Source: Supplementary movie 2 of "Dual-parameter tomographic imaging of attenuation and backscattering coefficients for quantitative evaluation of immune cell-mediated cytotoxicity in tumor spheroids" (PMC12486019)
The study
The authors grow spheroids of BT474 cells, a HER2-positive human breast cancer line, expose them to a drug or to human T cells (HER2-targeted CAR T cells, or mock-transduced T cells as control), and measure their optical properties with label-free optical coherence tomography.

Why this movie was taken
It belongs to the live fluorescence imaging run for comparison with the optical measurements. A spheroid sits in a well with labelled T cells (green) and propidium iodide, PI (red), a dye that enters cells whose membrane is compromised and is used here to report cell death. The fluorescence is overlaid on a grey bright-field view. Single panel, widefield THUNDER imager, 37 °C and 5% CO2. Images were taken every 10 min; the printed clock (h:min:s) runs from 0 to about 13 h 50 min. Scale bar 100 µm. The caption does not say whether these T cells are mock or HER2 CAR T cells.

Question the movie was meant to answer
Where are the T cells relative to the spheroid over time, and does PI signal in the spheroid change, and if so when and where?

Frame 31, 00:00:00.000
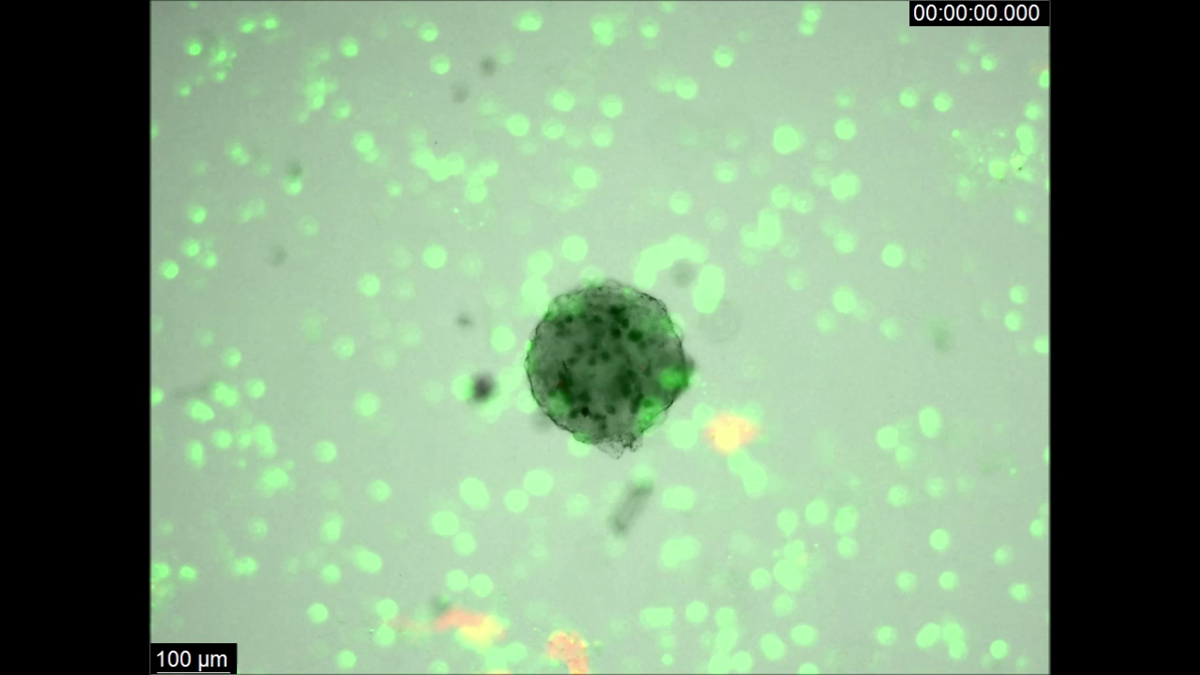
The spheroid is a compact ball of BT474 breast cancer cells, held together by cell-cell adhesion and carrying HER2, surrounded by human T cells free to move through the well. The movie's opening title names these as mock T cells, so they are the control: they lack the receptor that would let a CAR T cell bind HER2, form a synapse and release perforin and granzymes. They should kill little, apart from any alloreactivity; in another BT474 spheroid assay, mock T cells left viability unchanged, although settled dead T cells raised a dead-cell stain (PMC8744335). PI enters once a membrane fails and binds nucleic acids, so it reports a late step of death from any cause, in either cell type. The question is therefore how far T cells gather, and how much PI appears, without HER2 recognition.

At the start the spheroid is intact: about 220 µm across, with a smooth, sharply bounded rim and almost no PI beyond a couple of faint specks, though its dense core could hide weak signal. The T cells are mostly round and scattered across the well, with no strong accumulation yet. Several lie against or over the spheroid's edge, but widefield blur, which also makes them look oversized, cannot separate contact from overlap in depth. The strong PI sits outside, in a few clumps partly sharing the T-cell label, probably T cells or debris already dead at loading.

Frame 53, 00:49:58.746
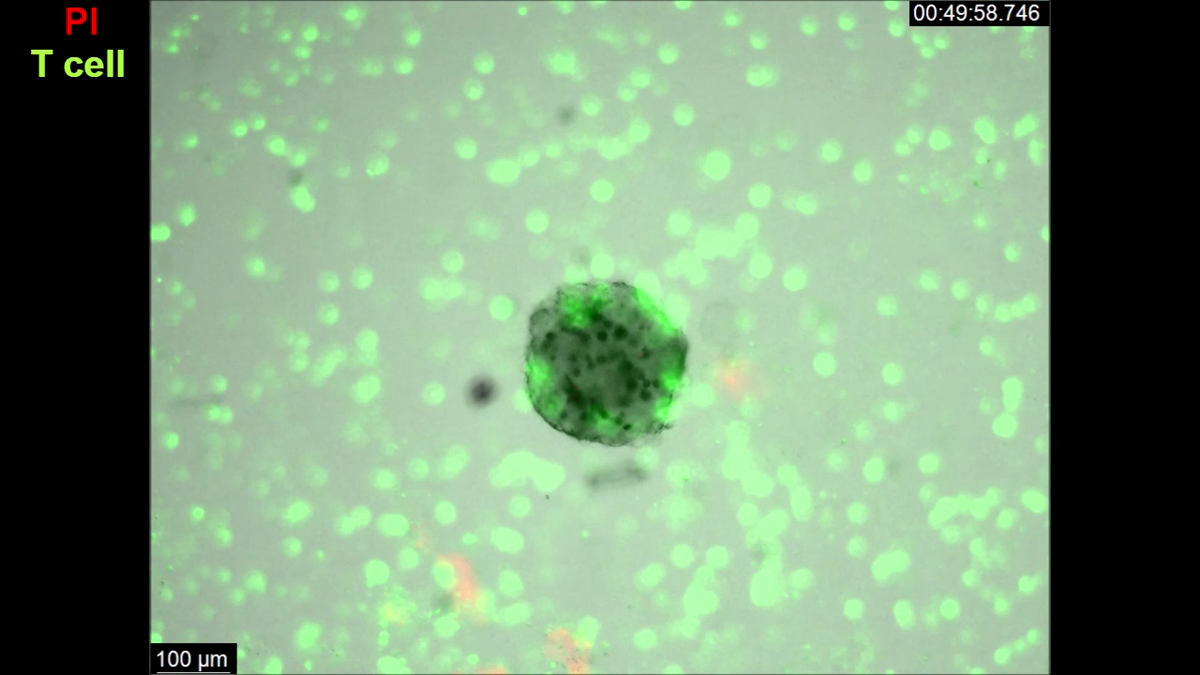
T cells are being carried together onto the spheroid's surface. On all sides of the tumour ball they move inward as groups, neighbours in step, at about 15 µm per 10 minutes, so settling down a curved well floor or a current in the medium probably brings them more than individual crawling or chemotaxis does. Their label over the ball grows from a few weak spots into several bright patches around the rim, clearly from about 20 minutes, and most continuous along the upper right side by 50 minutes. Adhesion such as LFA-1 binding ICAM-1 may then hold them; HER2 binding cannot, because these mock T cells have no CAR. Widefield cannot tell attachment from entry or overlap.

The spheroid itself turns anticlockwise by roughly 30 to 40° between 10 and 50 minutes, which carries its small lower knob round toward the lower right rim, so it rests loosely on the well floor and some shifts of the patches are its own rotation.

The BT474 cells show no clear new PI: the spheroid keeps its size and only the faint specks persist. The PI-positive clump outside loses T-cell label and dims, probably dead material dispersing or leaving focus.

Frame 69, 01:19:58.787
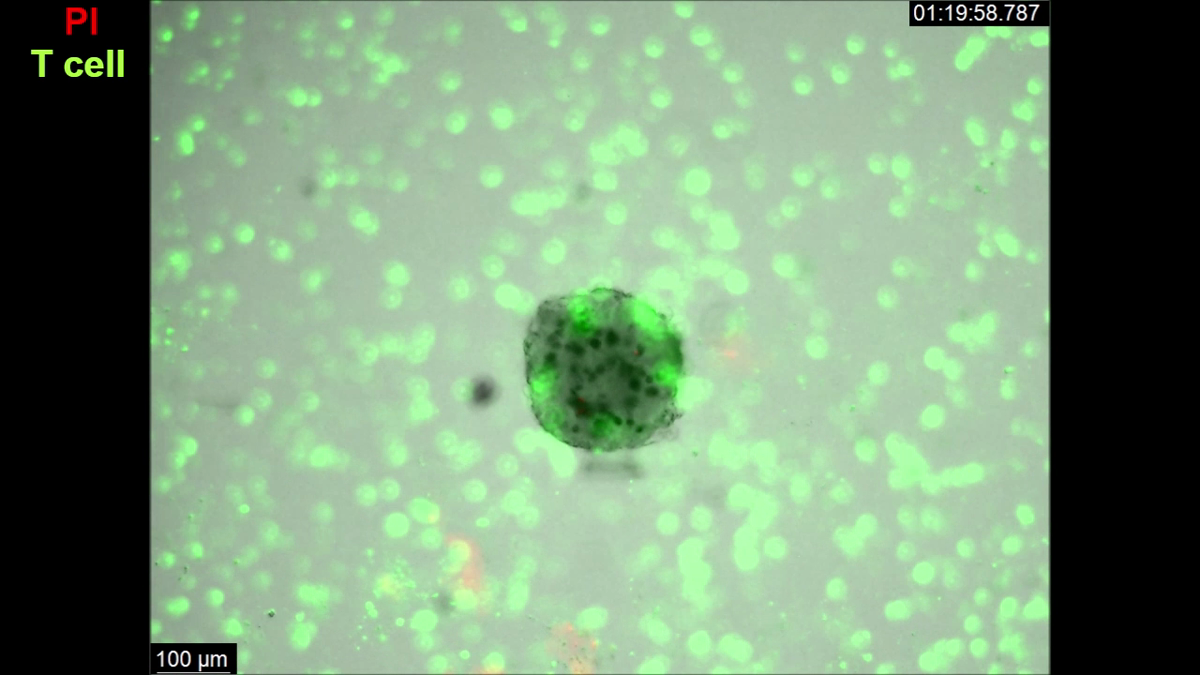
T cells are now consolidating on the spheroid more than spreading over it. The label that formed a strip along the upper right rim gathers into a brighter, rounded patch there and a separate one on the right side, while the top and left patches stay at the rim. T cells may crawl over the tumour surface and hold onto each other and onto BT474 cells through integrins, but the ball also keeps turning anticlockwise, by roughly 15° in this half hour, and patches stuck to it would shift with it. Delivery continues: a T-cell clump below the spheroid closes a gap of a few tens of micrometres and reaches the lower left margin by 1 h 20 min, moving with the same collective inward drift of about 16 µm per 10 minutes seen on every side. The centre remains without distinct T-cell patches, so penetration is not shown.

The BT474 cells still hold together at nearly unchanged size. PI remains limited to tiny specks, slightly clearer at lower left but too weak to call spreading death. Contact without killing is what T cells lacking the HER2 receptor should give.

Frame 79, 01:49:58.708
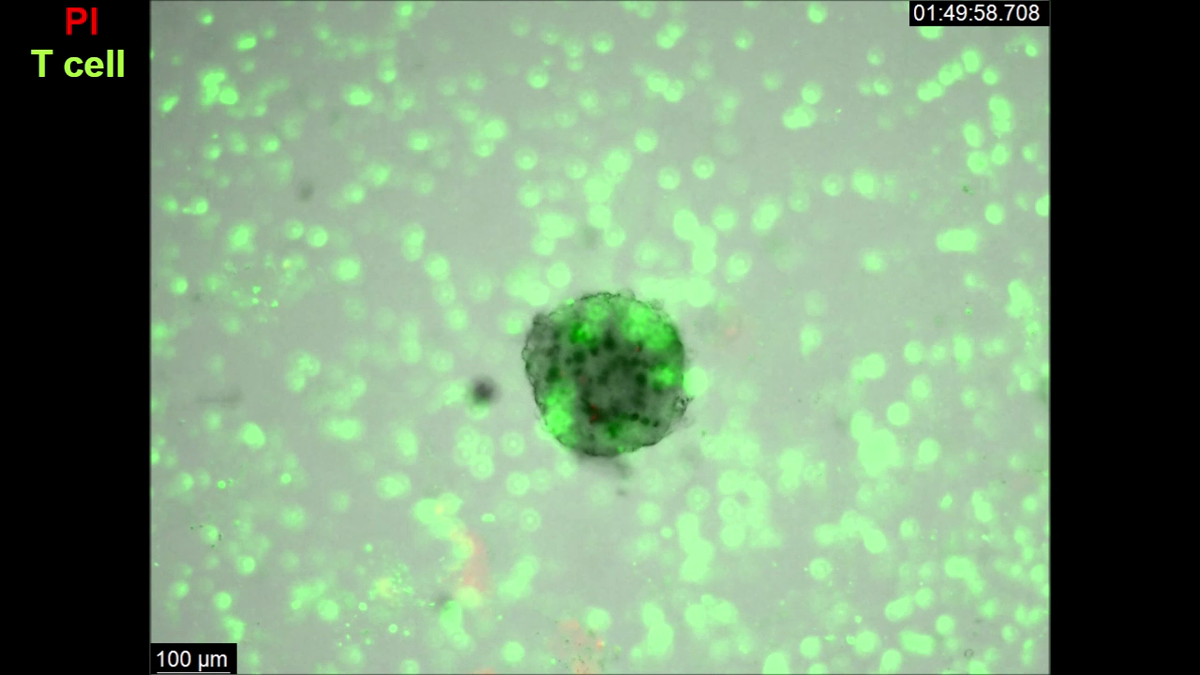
T cells are adding to their foothold on the spheroid, partly because the spheroid is turning beneath the view. The T-cell-labelled patch on the left shifts toward the lower left and brightens by about 1 h 40 to 1 h 50 min, in the same anticlockwise sense as the tumour ball's own rotation, as T cells stuck to its surface would. The clump that had reached that margin is no longer distinct outside, so it probably joined this patch, though overlap in depth could look the same. The upper patches also widen and extend a little inward, but the central region still has no distinct T-cell patch, so infiltration is not shown.

Delivery looks largely passive. Free T cells still converge on the ball together, now at about 13 µm per 10 minutes, and fluorescent fragments left of the spheroid travel as a group at some 45 µm per 10 minutes, which debris cannot do by crawling. Currents in the medium therefore probably carry material inward, leaving adhesion to retain the T cells that touch BT474 cells.

The BT474 cells remain cohesive at unchanged size. The few PI specks, mostly in the lower half, stay tiny, so T cells have gathered without any clear membrane failure.

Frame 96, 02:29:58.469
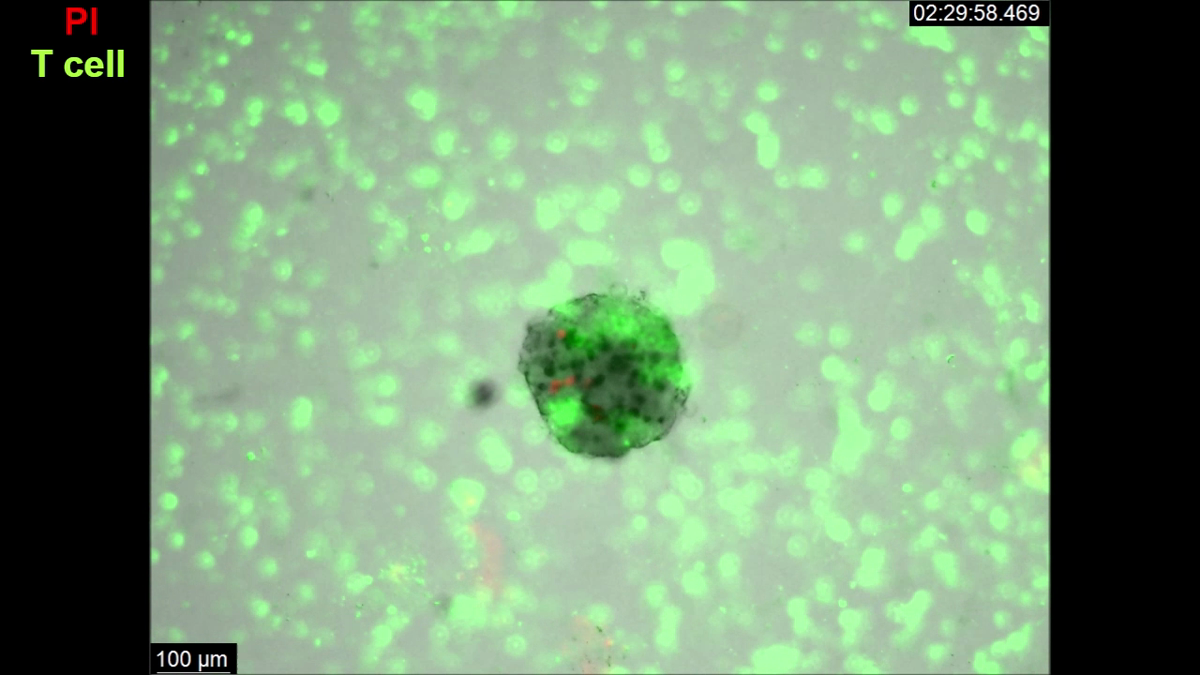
Cells within the spheroid are now losing membrane integrity, the first PI rise here that goes beyond the earlier specks. A PI-positive spot appears on the left side at about 2 h, strengthens by 2 h 10 to 2 h 20 min, and by 2 h 30 min is a small cluster with another focus at the upper left. These foci lie near the lower-left T-cell patch but mostly outside bright T-cell label, so they are probably BT474 cells, although a dying T cell or an older dead cell turned into view is possible. They follow T-cell accumulation, but that order does not make T cells the cause: mock T cells cannot recognise HER2, and the study's untreated spheroid also carries a few PI foci by this time.

T-cell label at the top and right merges into a broad band reaching inward, by further arrival, movement over the surface and the ball's slow turning; depth remains unresolved. T cells also form a dense clump just outside the upper right rim. Debris left of the spheroid drifts roughly 200 µm toward the right, several times faster than the T cells, which converge at about 11 µm per 10 minutes, so currents are present. The tumour ball remains cohesive and similar in size.

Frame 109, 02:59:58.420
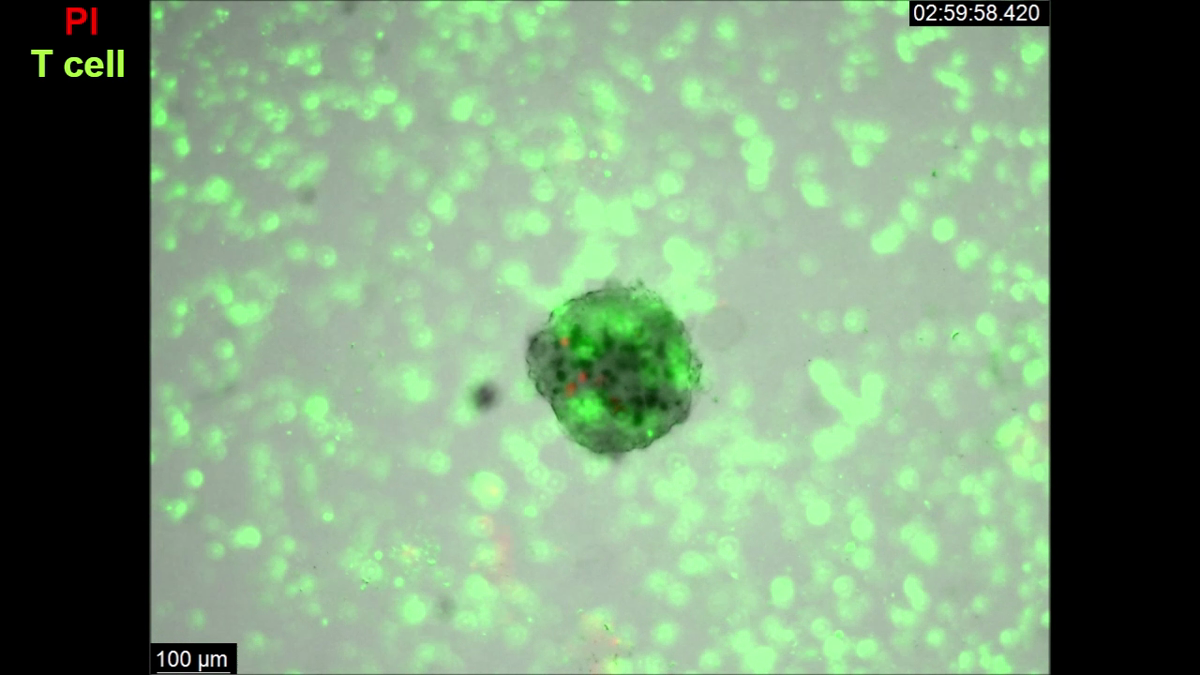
T cells are now building clusters with each other next to the spheroid as well as on it. The separate groups above the tumour ball merge from about 2 h 40 min, and by 3 h they form a continuous mass abutting its upper rim, while another aggregate takes shape well to the right. Homotypic LFA-1/ICAM-1 adhesion, strengthened if the T cells are activated, could hold them together. Free T cells on every side still converge at about 8 to 10 µm per 10 minutes, and labelled debris drifts in the same period to just above this mass, so passive transport helps gather cells there. HER2 recognition is ruled out by the lack of a CAR, and the shared motion gives no sign of chemotaxis.

On the tumour ball, the T-cell band breaks into patches reaching inward from the upper left, suggesting rearrangement over the surface, with entry still unresolved.

Death does not clearly spread: the PI foci on the left persist, separate slightly and shift with the spheroid by about 10 µm, so they belong to cells held in or on it. The BT474 cells stay cohesive at similar size, so membrane failure remains confined to a few cells.

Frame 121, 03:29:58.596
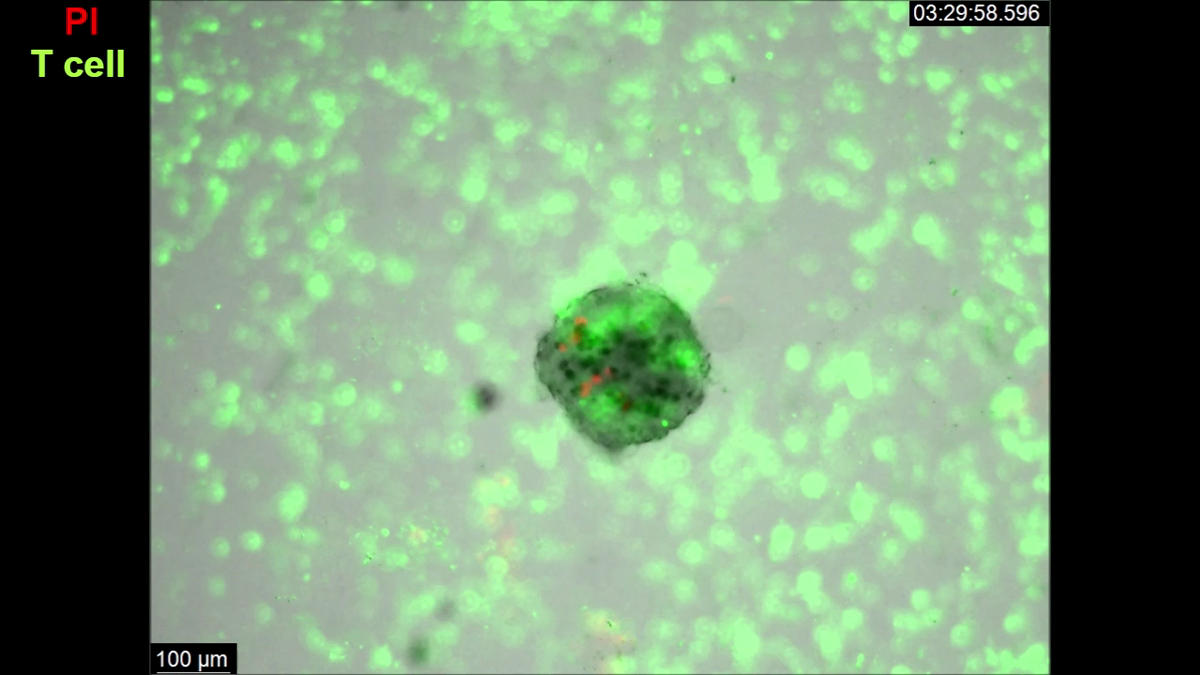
Membrane failure is extending modestly within the spheroid's left half. The single PI-positive spot at the upper left becomes a short string of two or three foci by 3 h 30 min, and the lower group lines up into a brighter streak. A few more cells there, probably BT474, may have become permeable, or PI may be filling cells already damaged. The spheroid also moves about 10 to 15 µm while a dark particle beside it stays put, and it still turns by a few degrees, so existing dead cells could come into view. The tumour ball otherwise stays cohesive and similar in size.

T cells remain packed against the upper rim, while their lower-left patch fades, through crawling away, a shift in depth or loss of label. The new PI does not follow the densest T-cell label, which fits background death of tumour cells at least as well as killing by T cells without a HER2 receptor. Away from the spheroid, the forked T-cell aggregate rounds into a compact clump and others form chains, showing that T cells still cluster without tumour contact.

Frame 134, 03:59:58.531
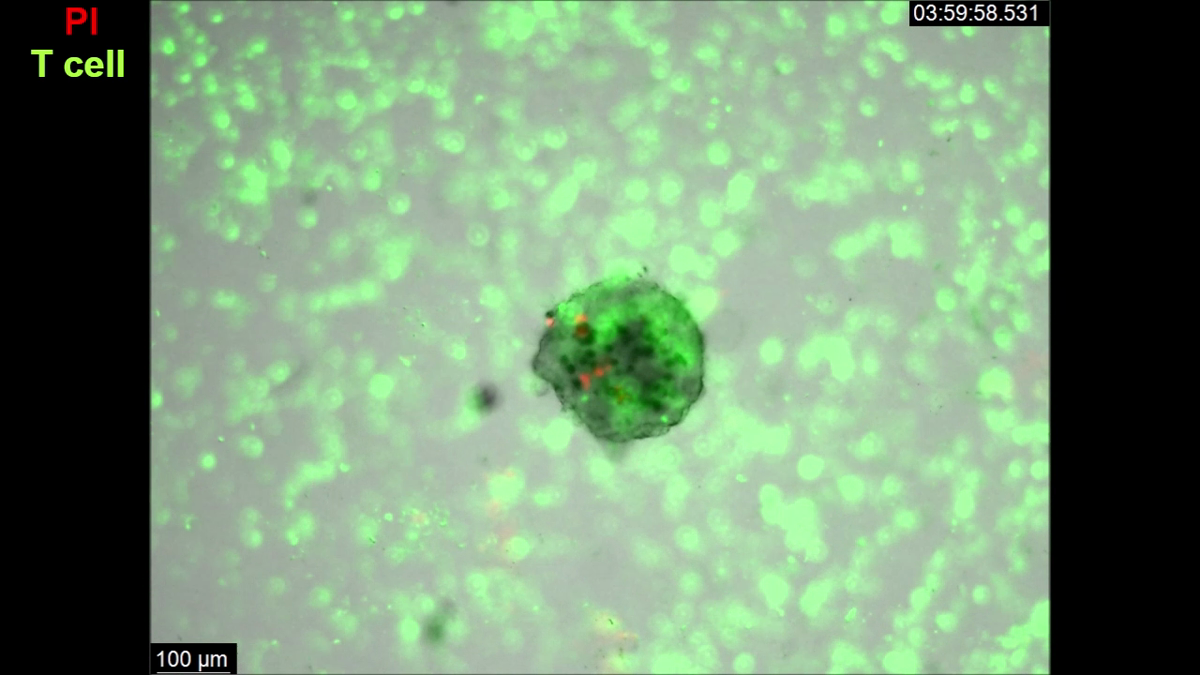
Cell death in the spheroid now reaches its edge but does not spread far. By about 3 h 50 min a PI-positive focus appears at the upper left rim, beside a small dark body that sticks out slightly, and both are still there at 4 h. This is probably a dying BT474 cell or fragment loosening from its neighbours, though a dead T cell or debris stuck to the surface would look similar. The older PI foci persist without clear growth, and the left side regains a pointed bulge, so slight turning may still bring dead cells into view. The BT474 mass keeps its size and cohesion.

T-cell label over the tumour ball becomes more continuous along the top and right, while the mass outside the upper rim thins into separate clumps. Some of those T cells probably moved onto the spheroid, but others may have dispersed, and entry remains unresolved. Far to the left, T cells join into a rod-like chain by 3 h 50 min, so they continue to cluster without tumour contact.

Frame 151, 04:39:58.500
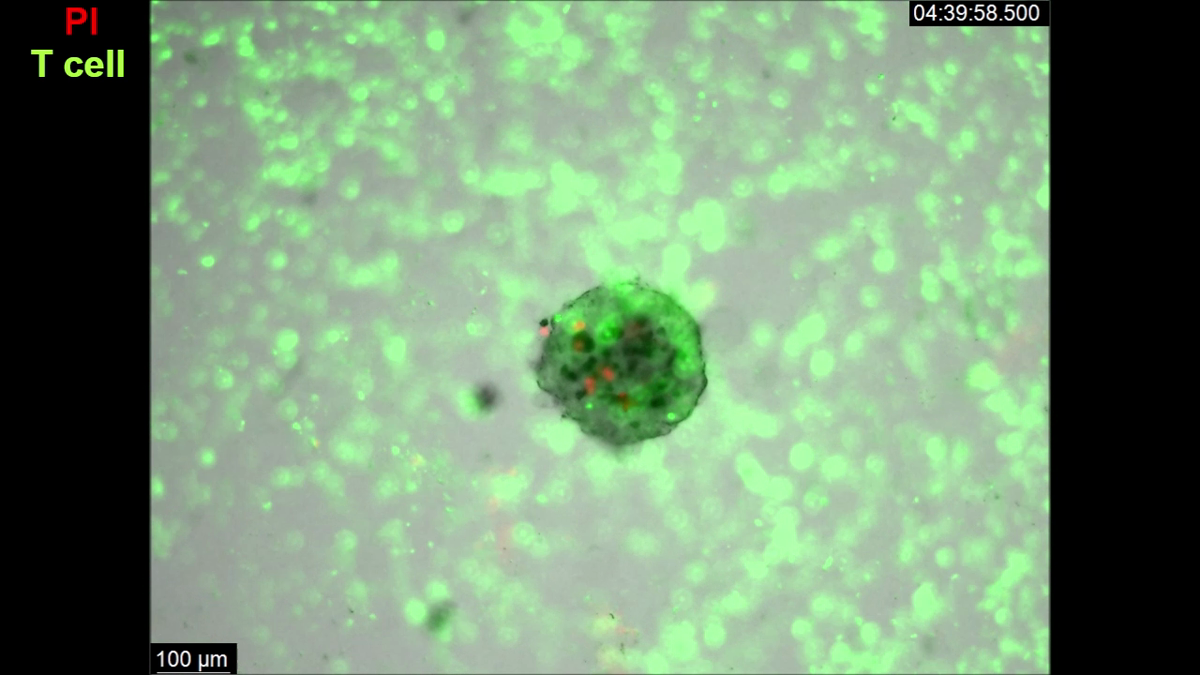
Membrane failure in the spheroid is creeping rather than spreading. The lower PI streak separates into distinct foci, and a weak spot near the lower centre, which shared T-cell label at 4 h, stands out more clearly by 4 h 20 to 4 h 40 min. Either PI is rising in a damaged BT474 cell or a dying T cell, or overlying T-cell label has moved away. A faint, diffuse PI glow also appears over the dark core in the upper right half from about 4 h 20 min, probably from permeable cells deep in the ball and out of focus. The upper-left foci and the PI-positive body at the rim persist, so that body remains attached. The BT474 cells still cohere, and their pointed left bulge smooths into a rounder outline, through local tightening or slight turning.

T cells redistribute instead of steadily accumulating: their label thins over the upper right interior of the tumour ball, while clumps outside the upper rim merge again into a mass reaching it. Exchange between the two is possible, but neither crossing nor entry is resolved. Far to the left, the rod-like T-cell chain shortens and bends into a compact arc, as if its cells pull together through homotypic adhesion.

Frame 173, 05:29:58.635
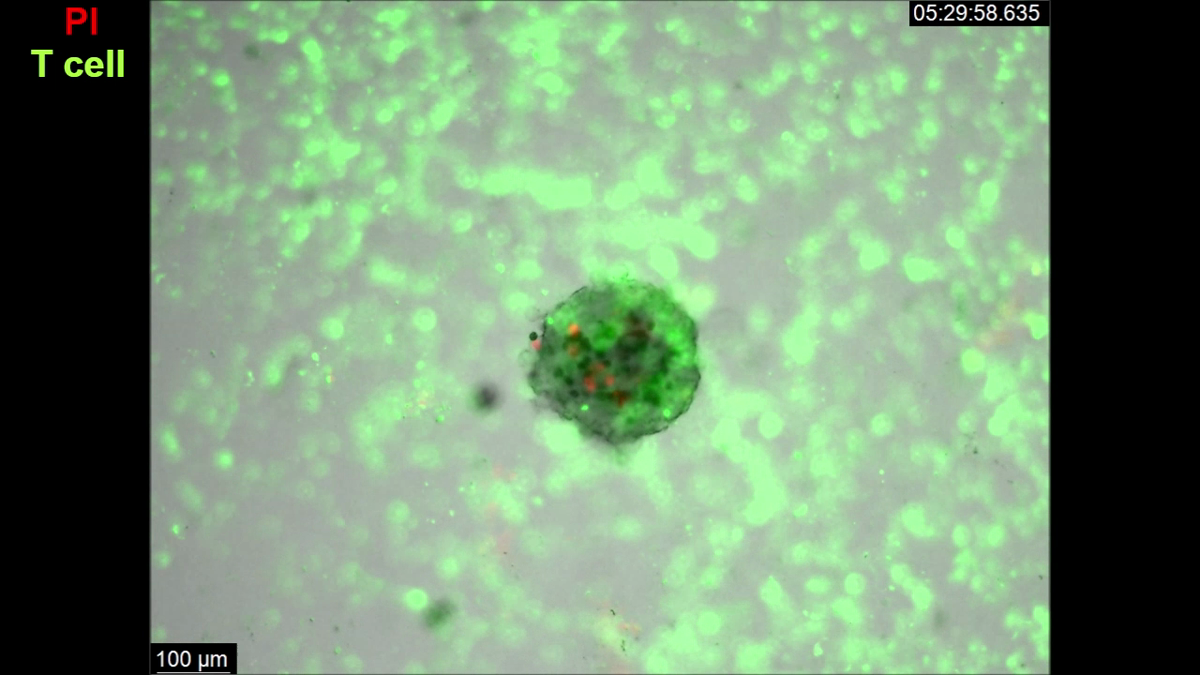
The spheroid's left edge is beginning to loosen while its body still coheres. Small, pale, rounded protrusions stand out from the left rim by 5 h 20 to 5 h 30 min, now several, where one had sat beneath the left bulge since about 3 h 50 min. They are probably blebs or BT474 cells losing adhesion to their neighbours, an earlier sign of injury than PI entry, since they lack obvious PI. Weakly labelled T cells or a newly exposed edge could look similar. The PI-positive body moves down the left rim from about 5 h 10 min, and the inner PI foci shift slightly in the same sense, so the spheroid is probably turning a little.

Membrane failure stays largely in the same foci and the faint diffuse glow of the core; the uppermost focus brightens, probably as more PI binds in an already permeable cell or as overlying T-cell label shifts. T-cell label spreads as patches along the right and lower right of the tumour ball, suggesting redistribution over its surface, with entry unresolved. Outside, T cells above the rim rearrange into a flatter band, and those to the lower right join into a larger mass.

